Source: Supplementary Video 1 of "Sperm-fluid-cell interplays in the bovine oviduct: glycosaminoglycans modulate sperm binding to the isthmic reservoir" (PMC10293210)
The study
The authors culture fragments of mucosa from the isthmus (the first part of the oviduct that sperm enter) of slaughterhouse cows at the pre-ovulatory stage. After four days, floating spheroids of epithelial cells are picked and used as an in vitro model to test how oviduct fluid and its components affect sperm binding.

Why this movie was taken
It is part of the basic description of the spheroid model before sperm are added. It shows live, untreated spheroids in Tyrode Lactate Pyruvate (TLP) medium, the control medium, after selection by shape and size (about 100 µm in diameter). It is a single view with no stain or fluorescent marker described; it looks like transmitted light, but the microscope is not stated. No sperm or oviduct fluid is mentioned for this movie. There is no printed clock or scale bar, and the frame interval is not given; the spheroid diameter is the only guide to scale.

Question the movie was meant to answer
What do the selected spheroids look like when alive, and how do they behave in the medium?

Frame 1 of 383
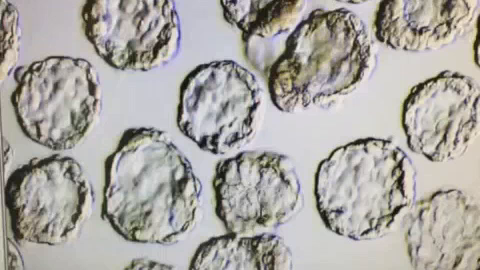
These floating spheroids are closed sacs of oviduct epithelium that formed in culture from fragments of isthmus mucosa. In the cow, this epithelium combines ciliated cells, whose beating moves fluid and oocytes or embryos, with secretory cells that contribute to oviduct fluid. Sperm bind mainly to the apical cilia of isthmic cells and form a reservoir before ovulation [PMC12278443]. In other work with the same culture method, a cavity opens inside each fragment within about three days and the apical side faces outward; outward ciliary beating is itself a selection criterion [PMC11494963]. Added sperm could therefore reach the binding surface directly. The study will test how oviduct fluid alters that binding; here the spheroids are alone in control medium, and the movie asks whether they look intact and active.

At this moment most spheroids appear well sealed: a continuous, bumpy cellular rim encloses a paler centre, as expected of an epithelial wall around a fluid-filled cavity. The cobbled relief across their faces probably reflects individual cells bulging from the wall, though relief-type contrast exaggerates it. The epithelium has not closed equally neatly everywhere, since one body beside the central spheroid is elongated and denser at one end, perhaps from folded or fused tissue. Individual cilia are not resolved, so beating, and any rotation it drives, must be judged from later frames.

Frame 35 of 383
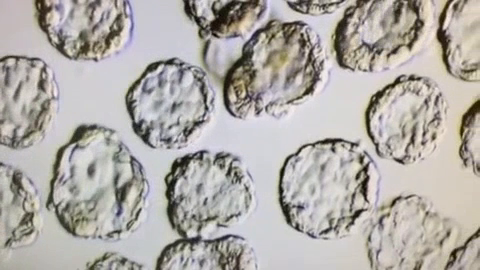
Some spheroids are now turning on their own, which suggests that their outer surface carries beating cilia. The spheroid above the centre gives the clearest sign: its rim cells swing clockwise by about 25°. The small spheroid below it loses its radiating creases and shows a different cobbled face, with a bulging cell appearing at its edge. Their large neighbour to the right keeps almost the same notched rim and facing throughout, so a current carrying everything equally would not explain the difference. Cilia on an outward-facing epithelium push against the medium; where their strokes are unevenly distributed, the net torque probably rolls the whole body. Spheroids that barely turn may have fewer or opposing cilia, or may rest against the dish.

The shared sideways shift is mostly movement of the view or medium, not swimming, since all the spheroids travel together with little change in their spacing. The walls stay closed and the cavities show no clear collapse, so the turning occurs without visible breakdown of the epithelium.

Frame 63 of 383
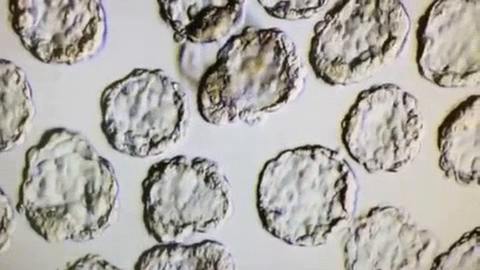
The spheroids still behave as separate bodies, and two of them now turn in opposite senses. The small spheroid at the right edge of the group swings its rim cells counterclockwise by about 20-25° while its pale centre becomes cobbled. The spheroid above the centre continues clockwise by a similar amount. A current or a rotation of the view would turn both the same way, so each is more likely driven by its own ciliated surface.

The upper right spheroid starts with a thick wall around an off-centre clear window. Over the interval that window is replaced by a cobbled cell sheet, and a small bulge comes into view on its edge. Its size hardly changes, so the epithelium has probably turned to present another side; its cavity has not collapsed. The large spheroid near the centre nearly keeps the position of its notched rim, and the small one to its left barely changes. In the pear-shaped spheroid the knob stays put while a denser patch begins to show at the lower left, so it has probably made a partial turn, although focus may contribute. Cilia remain unresolved.

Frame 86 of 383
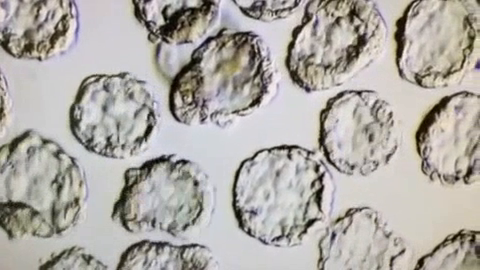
The epithelial sacs keep turning individually, and neighbours still go in opposite senses. The small right-hand spheroid carries its rim cells counterclockwise by about 30°, while the one above the centre goes clockwise by about 20°. The pear-shaped spheroid brings its dense lobe further round along the lower edge as its upper knob becomes less distinct, which makes a real turn more likely than a focus shift. The spheroid left of the large central one also changes outline, with a projection coming into profile on one side; it had barely moved before, so its turning is uneven in time.

The upper right spheroid again shows a clear window inside a thick wall, confirming that its cavity had not collapsed. Fine stripes crossing that wall probably mark tall epithelial cells seen side-on, as expected of columnar oviduct lining. The large central spheroid and the dense, lobed one above it nearly hold their facing. Uneven ciliary thrust remains the likely driver, though local currents could contribute and cilia are not resolved.

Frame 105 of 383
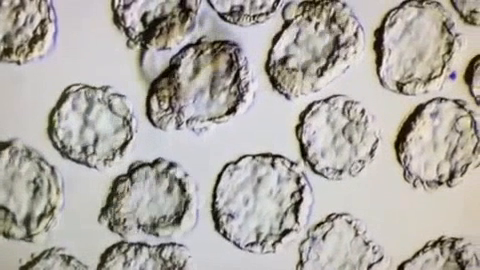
The spheroids keep turning at different rates. The upper right one shows how a spheroid can turn while part of its outline holds still. Its clear window gives way to a cobbled sheet and then returns, and a rounded cell or bleb appears at its upper edge. The striped wall of tall cells stays at its lower end throughout. Spinning about the long axis would keep this end in place while new faces pass by, although rocking or a focus change could contribute.

The small spheroid to the upper right of the large central one turns in the plane of view, carrying a rounded rim cell from its lower edge to its lower right, about 16° counterclockwise. The spheroid left of the large one loses its side projection and becomes rounder, with a thicker wall along its lower edge. The spheroid above that one, the early clockwise turner, slows to less than 10° and shows changing rim bumps. By contrast, the large central spheroid shifts its rim pattern by only about 5°. This difference between neighbours still favours local ciliary thrust, and the walls remain closed.

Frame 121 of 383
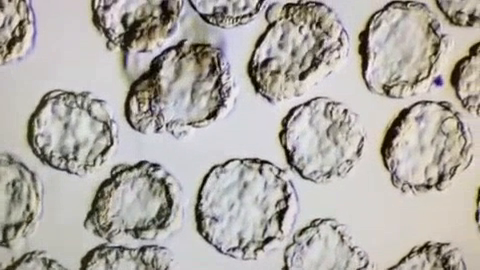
The spheroids continue to turn, each at its own rate, and the upper right one is repeating its cycle. Its clear window again gives way to a cobbled sheet crossed by a dark fold, while the bleb stays at its upper edge and the pale, striped wall at its lower end. This recurrence strengthens the case for a spin about its long axis. The spheroid left of the large central one also changes face: its mottled interior clears into a pale window ringed by thick epithelium. Probably a turn has aligned its cavity with the line of sight; swelling is less likely, since its overall size hardly changes.

The large central spheroid is turning too, slowly: its notched wall moves clockwise by roughly 7°, while its small upper-right neighbour goes counterclockwise by a similar amount. The dense, lobed spheroid keeps its knob, cleft and the small cells protruding from its lower edge. The pale, curved body between it and its dense neighbour is probably another sac at a different depth, because its tinted core slides across behind the lobed spheroid toward the upper right rim. Nothing here shows that this body tethers the lobed one, whose cilia may simply be few or opposed. No wall visibly opens.

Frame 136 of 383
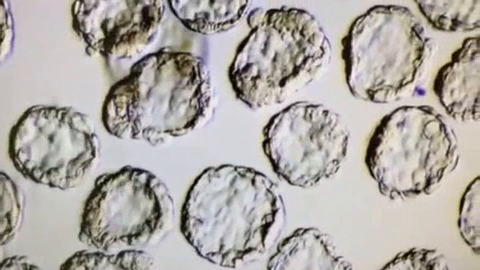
The ciliated sacs turn at unequal rates, with some slowing as others go on. The small spheroid to the upper right of the large central one continues counterclockwise at a slower pace, about 5°, and its rounded rim cell moves further up its lower right side. The large central one goes the other way: its notched wall shifts clockwise by about 8°. The spheroid left of it turns counterclockwise by roughly 10°, yet its pale window stays ringed by thick epithelium. A turn in the plane of view explains this better than contraction, since the size hardly changes.

The upper right spheroid now shows little change: its dark fold, cobbled face and bleb all persist, so its spin has slowed or stopped for now. The far-left small spheroid brings a thicker wall segment to its lower edge. The dense, lobed spheroid still holds its facing as all drift together, so balanced or sparse cilia remain possible. Neighbours turning in opposite senses still argue against one shared current as the cause.

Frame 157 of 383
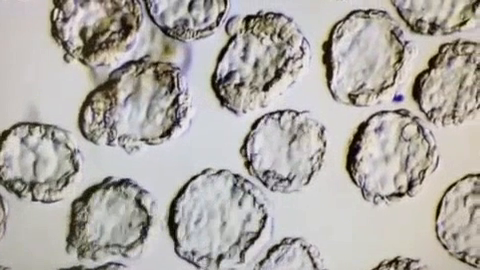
The large central spheroid now turns more strongly: its notched wall moves clockwise by roughly 15° and its face changes late in the interval. The small spheroid to its upper right continues counterclockwise by about 20°, as a rounded cell leaves its lower right rim and a darker clump of cells appears below. The spheroid left of the large one loses its ringed window behind a cobbled cell sheet, also late and with little change in size. This supports my reading that its cavity had only turned into line of sight. The far-left spheroid brings a ridged face and a thicker lower wall into view.

The two right-hand spheroids barely turn. Beside the upper of these, a dark particle does not stay quite fixed: it creeps along the sac's margin by about 4% of a sac diameter, close to a pale film. It may be held in mucus or cell debris that moves slowly over the cilia, although a weak current between the two sacs could do the same. The spheroid with the dark fold and bleb remains paused, and the dense, lobed one holds its facing.

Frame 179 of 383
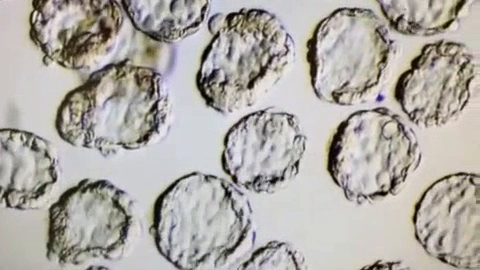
The large central spheroid continues the turn it has been making and presents a new face. Its thick, notched lower-right wall gives way to a smoother rim, a small bulge comes into profile on the opposite side, and thin dark flecks appear along its right margin. Its size hardly changes, so the epithelium has probably rotated without being remodelled or swelling. The face now changes faster than the rim moves round, so the sac is probably also rolling out of the plane of view, not only turning within it. A shift in net ciliary thrust, or in contact with the dish or a neighbour, could change the axis in this way.

The small spheroid to its upper right keeps turning counterclockwise, by about 25°, as its dark clump spreads into a broader thick lower rim beneath a more ridged face. The dense, lobed spheroid still keeps its cleft and protruding cells, and the one with the dark fold and bleb remains paused. The dark particle is now almost stationary relative to the upper right-hand spheroid, consistent with trapping at its surface. No wall visibly opens.

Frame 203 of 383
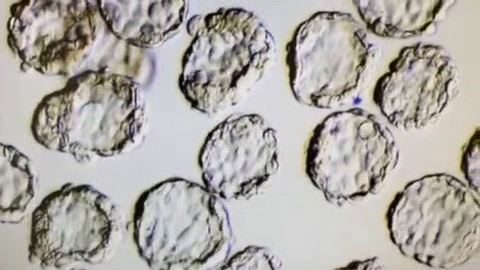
The large central spheroid and its small upper-right neighbour now nearly touch, and they turn in opposite senses. The large one continues clockwise by about 12°, with a new notched stretch of wall along its right side and the small bulge still faintly in profile opposite. The small one carries its rim cells counterclockwise by about 25°, and its dark fold climbs along its lower right edge. At their meeting point the two surfaces therefore move the same way, like meshed gears. Each may be driven by its own cilia, but the flow or drag in the narrow gap could also couple them. Contact evidently does not stop turning.

The two right-hand spheroids serve as a control. Two clear, rounded bodies in the lower one, probably vacuoles or swollen cells, stay nearly in place, as do the striped tall cells of the upper one, while the dark particle creeps a little further along that sac. The shared drift therefore does not turn every sac. The dense, lobed spheroid and the one with the dark fold and bleb also hold their facing.

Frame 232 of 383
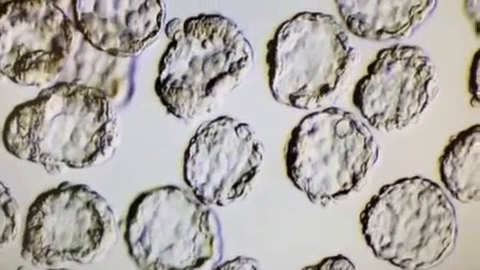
The epithelial surface beside the dark particle may be more active than it looked. After its slow creep along the margin of the upper right-hand spheroid, the particle leaves the gap near frame 214. A dark patch appears on that sac's adjacent wall with a faint streak trailing from it into the gap. The jump looks sudden, but fine detail in this recording refreshes only about every ten frames, so its true speed is unknown. The particle was probably drawn inward along mucus by beating cilia, though a recoiling strand or local current could do the same. The sac itself does not turn, so local surface transport need not rotate the whole body.

The lower-right spheroid turns, exchanging a smooth, streaked face for cobbled cells and a beaded rim. The small central spheroid keeps turning counterclockwise, by almost 25°: a clear, rounded cell or vacuole travels along its rim from the right toward the top while the dark fold rises along its lower right side. The large sac touching it continues slowly clockwise. The dense, lobed spheroid and the one with the bleb remain paused, and no wall visibly opens.

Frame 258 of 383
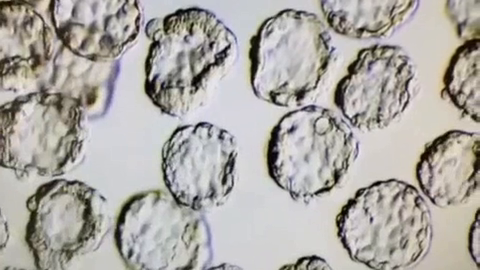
The small central spheroid continues its counterclockwise turn, by about 30°. Its clear, rounded body is carried from the upper right round to the top of the rim, where it shows as a bulging cell in profile, and the dark fold reaches the right side. The body neither bursts nor vanishes; its change of look is a change of viewing angle. The larger spheroid to its right keeps a similar clear body nearly in place, so the shared drift does not explain the difference. Below, the small sac's edge now overlaps that of the large clockwise-turning one, so the two lie at slightly different depths.

The lower-left spheroid also turns, bringing a rounded bulge and then a tapering lower extension into profile around its persistent pale window. This seemingly round sac therefore probably has an irregular or incompletely rounded end, although trailing debris is possible. The dense, lobed sac changes face after its long stillness: its dense lobe gives way to paler, cobbled cells, though it is partly cut by the edge of the view. The spheroid with the bleb at most tilts. The dark patch remains on the upper right-hand spheroid's wall but becomes less distinct, so its identity as the captured particle is uncertain.

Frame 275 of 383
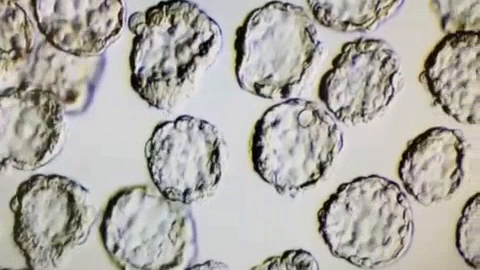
The epithelial sacs turn more slowly in this interval. The lower-left spheroid keeps its pale window ringed by thick epithelium, though the face within it becomes grainier, and its whole outline swings counterclockwise by only about 5-8°. Its rounded bulge and tapering lower extension move with the wall. That extension therefore probably belongs to the sac, an incompletely rounded end, and is less likely to be trailing debris. The dense sac above it, now leaving the view, exchanges a bumpy lower rim for a smoother one, so it is still turning.

The small central spheroid has slowed to about 7° counterclockwise: the same bulging cells line its upper rim and its dark fold stays near the right. Its slowing comes while it overlaps the edge of the large sac below, so contact could add drag, but weaker net ciliary thrust would look the same. The spheroid with the bleb shows only more shadow across its face, at most a slight tilt, and its larger neighbour keeps its clear, rounded body in place. The walls remain closed, and cilia are still not resolved.

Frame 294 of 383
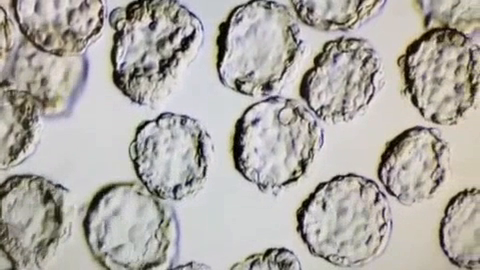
Most epithelial sacs turn little here, and the visible changes lie around the edges of the group. The small right-hand spheroid gradually trades its pale central area for a more cobbled cell sheet at nearly the same size, so it has probably rotated. The lower-left spheroid keeps its ringed pale window for most of the interval; only at the end does the window become mottled and crossed by folds, which fits a cavity turning out of the line of sight. On the blurred spheroid near the top left, a dark spot fades from the lower edge; it may have rotated away, but that sac lies at another depth, so a focus change is possible.

The central group is nearly still. The clear, rounded body keeps its place and its smaller neighbour carries its bulging rim cells round by only about 7°. The sac just beyond the clear body, to its upper right, shows no measurable turn at all. A slowing this widespread suggests balanced thrust or light restraint, not failing tissue, since the walls remain closed.

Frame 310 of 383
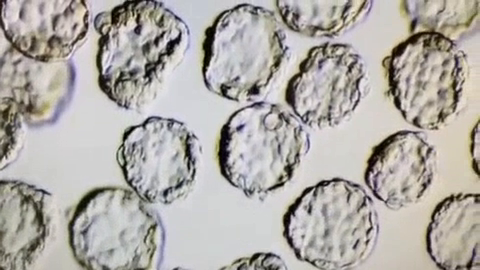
The epithelial sacs are in a quiet phase, with the central group holding its facing and a few neighbours turning slightly at most. In the spheroid with the clear, rounded body, that body, the dark fleck across from it and the small protrusion on the lower rim keep their spacing while the sac drifts with the others. The clear body neither grows nor bursts, so a stable vacuole or swollen cell fits better than ongoing breakdown of the wall.

The spheroid just above it nearly touches it, and pale, ragged material stays along that upper sac's right margin. If this is mucus or shed cell material, it could restrain both sacs and their close neighbour, but balanced ciliary thrust would look the same.

The upper right-hand spheroid shows a clearer rounded cell on its left rim and more elongated surface relief, suggesting a slight turn. The lower-left sac gains a deeper fold near its right rim, from a small tilt or a focus change.

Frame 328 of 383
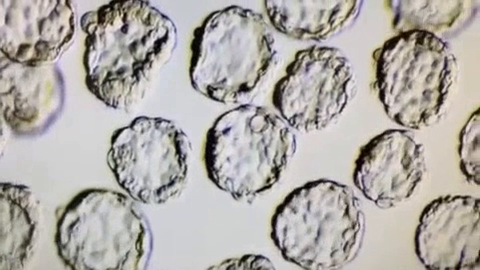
Most of the central epithelial sacs are still pausing, but the sac to the lower right of the one with the clear body starts turning again late in the interval. Its evenly cobbled face becomes more broken, and a rounded cell and thin pale film become clearer along its right rim. Its size hardly changes, so rotation fits better than swelling. The film could be mucus or a stretched cell bleb.

The sac with the clear body keeps that body, the dark fleck and lower protrusion in place. The sac just above it shows a clearer rounded cell at its ragged right margin and slightly altered dark patches along its lower wall, at most a small tilt; the loose material evidently does not lock it rigidly, if it restrains it at all.

The blurred sac at the far left moves downward relative to the group as a dark fold becomes visible. It probably drifts and turns at another depth, though focus may contribute. No wall visibly opens.

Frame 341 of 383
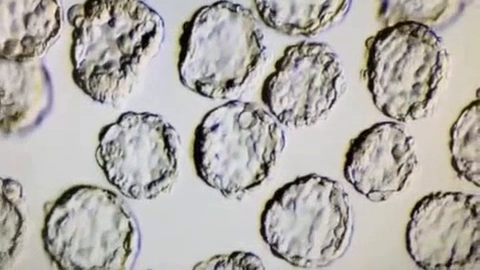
Turning has spread along the right side of the group while the central sacs turn slowly or hold, so each epithelium still seems to set its own rate. The sac to the lower right of the one with the clear body continues the turn it had just begun: by mid-interval its cobbled face gives way to smoother, elongated relief, and the rounded cell on its right rim is lost from view. The pale film beside that cell thins but does not vanish, so it may be a layer of mucus or stretched cell surface wrapping that side.

The small right-hand sac brings a dark, rounded patch from its margin onto its upper face, and the flattened, clear bulge on its lower rim becomes more prominent. The upper right one trades its pitted face for longer ridges, probably by a smaller turn. At the far left, a rounded cell comes into profile on a sac leaving the view.

The clear body and dark fleck keep their spacing, while the sac to their left creeps counterclockwise by about 4°. These neighbours share the same drift, so uneven ciliary thrust remains the best explanation.

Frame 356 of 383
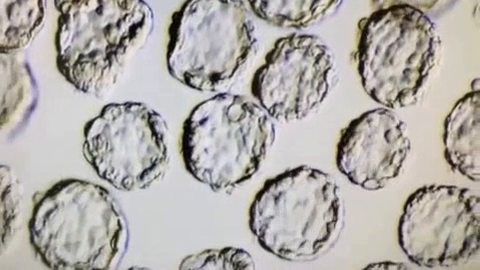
The epithelial sacs on the right side of the group go on turning while the central ones turn slowly or not at all. In the sac to the lower right of the one with the clear body, elongated relief gives way to a paler centre with short folds. The pale film remains along its lower right side, so it is probably attached mucus or stretched cell surface rather than loose material.

The small right-hand sac's dark patch shrinks and shifts toward its upper right rim, while the flattened, clear bulge keeps its place below. A partial turn leaving that end nearly fixed would explain this. The lower-right sac loses its diagonal ridges and shows a paler centre inside a beaded rim, from a turn or a focus change.

The clear body and the striped tall cells at the lower end of the sac with the bleb hold their places. The sac to the left of the clear body still moves, carrying its bulging rim cells counterclockwise by about 5°. Slow and still sacs thus keep intact walls beside faster ones, still favouring local ciliary thrust, though no cilia are resolved.

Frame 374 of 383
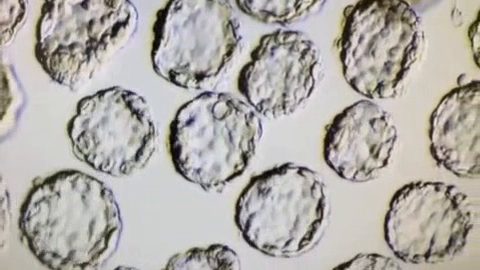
The sac to the left of the one with the clear body speeds up its counterclockwise turn, moving by about 16°, mostly late in the interval. Its thick, dark wall segment is carried from the lower right up toward the right side, and its angular right wall becomes rounder, at nearly the same size. It had been creeping the same way before, so this is a faster spell of one continuing rotation, as if net ciliary thrust had risen or drag had eased.

The small right-hand sac gradually loses the flattened, clear bulge from its lower rim while folds persist near its upper right. Rotation could carry the bulge out of profile, so the end I described as nearly fixed was not fixed for long. The sac below the central group shows new dark relief at its upper left, yet keeps the pale film along its lower right, so a partial turn or rocking is likely.

The clear body, dark fleck and lower protrusion keep their spacing, turning together by a few degrees at most, so shared drift still cannot explain the neighbours' changes. The walls remain closed, though cilia are still unresolved.

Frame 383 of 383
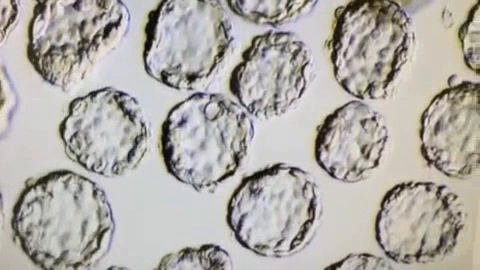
The epithelial sacs barely change over these last few frames, so the movie ends in a quiet phase. The sac to the left of the one with the clear body keeps its thick wall segment on its right to lower right side, so its faster turn has slowed again. The sac below the central group keeps its new dark relief and pale film. At most, the small right-hand sac tilts slightly, as the fold near its upper right becomes a little sharper. The clear body and dark fleck still keep their spacing while all the sacs drift together.

Over the whole movie, the untreated spheroids look like intact, closed epithelial sacs that turn at their own rates, some speeding up and slowing, some going opposite ways, and a few hardly turning. No breakdown is visible. Uneven beating of outward-facing cilia remains the likeliest driver, since neighbours in the same drift behaved differently. That is still an inference, however: no cilia were resolved, and tilting, local currents or focus changes may explain some of the smaller changes.

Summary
The spheroids are closed sacs of isthmus epithelium. In other work with this culture method, their ciliated, apical side faces outward [PMC11494963], so uneven beating can turn the whole body. Times are frame numbers, as the real interval is unknown.

At frame 1 most sacs have a continuous cellular wall around a paler centre, probably a fluid-filled cavity. Neighbours then turn at different rates and in opposite senses. One small sac turns counterclockwise throughout, roughly 250° in all, fastest around 40-90, 150-200 and 245 and slow after 260. The sac above the early centre turns clockwise by about 80° before 100, then nearly stops. The large central sac turns clockwise, slowly at first and faster from about 105 to 160, then also changes face. One elongated sac alternates between a clear window and a cobbled sheet from about 35 to 121, probably spinning about its long axis, then mostly pauses. Right-hand neighbours change face from about 328 to 374. The last frames are quiet.

The dense, lobed sac nearly held its facing until about 245, then changed face as it left the view. Three neighbouring sacs at the right turn little: two hardly at all, the one with the clear body slowly, by about 45° over some 290 frames. Shared drift moves all the sacs, so it cannot explain these differences. No wall visibly opened.

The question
The movie answers this partly. It shows appearance fairly clearly: live, selected spheroids are mostly round or oval sacs with a bumpy cellular wall, and many have a paler centre (frames 1, 121, 232, 383). Selection leaves some variety, including a dense, lobed sac and one with a bleb.

Behaviour is now fairly clear too: sacs stay separate and intact while many rotate, and the best evidence is rim cells carried round the outline beside unchanged neighbours (1-105, 136-258, 356-374). The cause is less certain. The authors' caption attributes the movement to ciliary beating on the outer surface, and opposite turning of neighbours fits this, but no cilia are resolved here. Without a frame interval or scale bar, speeds cannot be given in real units, and fine detail refreshes only about every ten frames, so apparent sudden changes are poorly timed.

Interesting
1. Neighbouring sacs turn in opposite senses. The large central sac goes clockwise and the small one almost touching it counterclockwise, so their facing surfaces move the same way, like meshed gears. Each may follow its own cilia, or flow in the gap may couple them. Confidence: high for the opposite turning, low for coupling. Test: high-speed imaging of cilia and tracer beads around single and paired sacs, with and without a ciliary inhibitor.

2. The right-hand cluster turns little while it is in view, with pale material beside its sacs. Mucus or debris may restrain them, or their cilia may be few or balanced. One keeps a clear, rounded body in its wall from about frame 97 to 383 without bursting; it could be a vacuole, a swollen cell or a small second cavity. Confidence: high for the stillness and persistence, low for cause and identity. Test: remove mucus, and image cilia, membrane and viability markers.

3. A dark particle creeps along the margin of one of these still sacs from about 92 to 213, by roughly a quarter of a sac diameter, then leaves the gap as a patch appears on that sac's wall. Ciliated cells may carry mucus and particles over a sac that does not itself rotate, but a current could also have moved it, and the patch may not be the particle. Confidence: moderate for the creep, low for the cause. Test: track fluorescent beads with mucus labelled and cilia blocked; such mucus could also affect sperm access.

